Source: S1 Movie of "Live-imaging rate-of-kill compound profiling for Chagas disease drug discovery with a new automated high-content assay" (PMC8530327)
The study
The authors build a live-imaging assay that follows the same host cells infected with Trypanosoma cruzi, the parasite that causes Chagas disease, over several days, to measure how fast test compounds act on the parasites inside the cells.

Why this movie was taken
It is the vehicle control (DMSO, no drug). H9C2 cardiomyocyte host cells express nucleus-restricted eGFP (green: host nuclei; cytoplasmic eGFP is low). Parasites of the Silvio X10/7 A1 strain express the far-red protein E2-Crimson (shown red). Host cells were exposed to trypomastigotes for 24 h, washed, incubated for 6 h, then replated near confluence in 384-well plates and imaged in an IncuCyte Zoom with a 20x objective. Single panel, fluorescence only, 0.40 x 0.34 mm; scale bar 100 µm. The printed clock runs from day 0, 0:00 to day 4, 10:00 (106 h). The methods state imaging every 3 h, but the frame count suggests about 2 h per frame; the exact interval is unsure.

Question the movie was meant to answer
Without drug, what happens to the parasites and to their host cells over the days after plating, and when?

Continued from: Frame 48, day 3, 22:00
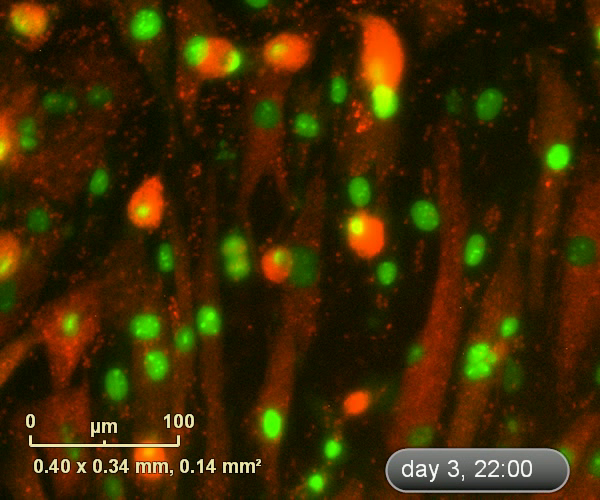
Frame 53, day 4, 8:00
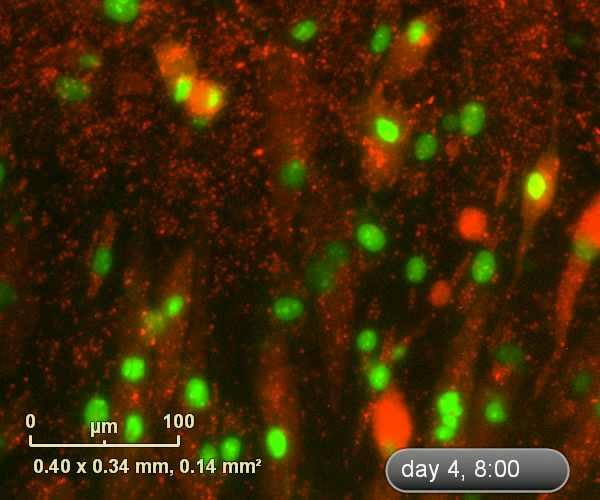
Mass egress now becomes evident, roughly 130-134 h after exposure began. Separate parasites first thicken into a field along the upper edge at 4:00, then carpet much of the upper half by 6:00-8:00. They cross gaps and host boundaries without following a cell outline, so most are probably extracellular. Rounded hosts are lost around the same time: the dense upper-right host is gone by 0:00, the central sphere by 4:00, and most of the packed, rounded cells in the left and upper field vanish together between 4:00 and 6:00, suggesting that ruptures contribute. However, the field starts at the upper edge before that last group goes, so hosts out of view or already detached probably also supply it. The timing fits trypomastigote release, and motility or fluid flow could spread the parasites, but their form is not resolvable.

Egress is staggered: the long central-right host pulls in by 4:00, stretches again by 6:00, and is a dense, still-filled oval by 8:00. Two E2-Crimson spheres nearby lack evident eGFP at 8:00, probably dying hosts or remnants. Many parasite-poor hosts keep smooth nuclei, and the multilobed nucleus persists at about 42 h. Some earlier losses read as detachment may have ended in release elsewhere.

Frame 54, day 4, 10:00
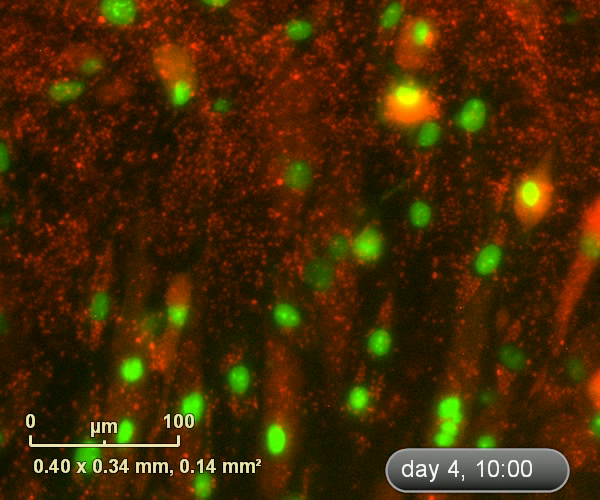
Parasite egress and host loss carry on to the end of the movie, about 136 h after exposure began. The released parasites still carpet the upper half, with little further rise in their count there, and now extend into the lower half, where separate parasites increase by roughly a fifth within 2 h; this fits outward spread or new release. The filled oval host vanishes within 2 h, as do the two E2-Crimson spheres lacking eGFP and one rounded host at the upper left. No dense parasite cloud marks the oval's place, so detachment or rapid dispersal fits better than a local burst that stayed put.

More loaded cardiomyocytes contract: one at the upper right probably becomes the bright, rounded double-positive body, and the nearby spindle pulls in its long processes. Either could be near loss, but earlier contractions sometimes reversed. Many parasite-poor hosts keep smooth nuclei, and the multilobed nucleus persists at about 44 h. Without drug, then, amastigotes multiply for days before staggered egress; reinfection by the released parasites cannot be established here.

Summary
*T. cruzi* amastigotes multiply in the cytosol of H9C2 cardiomyocytes, here without drug. At day 0, 0:00, at least 30 h after exposure began, many hosts carry a few to about twenty parasites beside the nucleus, and others carry none. By 12:00, one traced group grows from about twenty to roughly fifty. The area filled by parasites rises about fivefold by day 1, 4:00, doubling roughly every 11 h, then grows more slowly as hosts fill. Growth is staggered between hosts. By day 2, 2:00, many hosts are packed yet keep smooth, eGFP-positive nuclei, move and sometimes divide. Packed hosts also contract, often reversibly, including a brief collective contraction at day 2, 18:00. From day 3, more contracted hosts round and disappear, often probably by detachment. Separate parasites stay at a fairly steady density between hosts until day 4, 2:00, form a field along the upper edge at 4:00 and carpet the upper half by 8:00. At 10:00 the field extends lower and few packed hosts remain, but many parasite-poor hosts keep smooth nuclei.

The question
The movie answers this partly. Parasite multiplication is clear from day 0, 0:00 to 14:00, and packing from day 1, 4:00 to day 2, 2:00. Loss of loaded hosts is clear, scattered at first, faster from day 3, 18:00 to 22:00, and greatest at day 4, 4:00–6:00. The parasite field at day 4, 4:00 to 10:00 shows mass egress by about 130–134 h after exposure began; small releases may have come earlier. The movie does not resolve conversion to trypomastigotes, reinfection, or whether each vanished host burst, detached or left the view. E2-Crimson brightness cannot stand in for parasite number, because host thickness and a background step at day 2, 18:00 also change it. The study's nifurtimox and benznidazole wells lose nearly all parasites and show none of the bright, rounded, packed bodies, which ties those bodies to parasite load; drug-treated wells are still not uninfected controls, so not every host death can be blamed on infection.

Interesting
First, loaded hosts divide and pass parasites to both daughters (day 2, 2:00–4:00), so mitosis could spread infection without egress. I am fairly sure. Lineage tracking with a membrane marker, counting parasites per daughter, would measure this. A rounded, infected host gives rise to a multilobed nucleus that lasts from day 2, 14:00 to the end, suggesting faulty division. In infected fibroblasts T. cruzi blocks cytokinesis and leaves cells with two to four nuclei [PMC2709661]. But one lightly infected host here had a double nucleus at day 0, and touching nuclear clusters also appear in drug-cleared wells, where they could have formed earlier. Comparing their frequency in infected and uninfected cells would test the link.

Second, packed hosts contract and respread, many together at day 2, 18:00. The contraction is clear. A plate-wide disturbance probably set it off, because the background jumps at the same time in the nifurtimox and benznidazole wells; what it was, and whether heavy burden makes hosts more sensitive, is not known. Single-cell contractions at other times need another cause. Instrument logs, uninfected wells with a cytoplasmic marker and myosin inhibition could separate these.

Third, the parasite field begins before the cluster of host losses in the left and upper field (day 4, 4:00–6:00). Parasites probably also arrive from hosts out of view or detached, but local release is possible. Wider, minute-scale imaging with stage and membrane-integrity markers would show where hosts rupture and which form emerges.

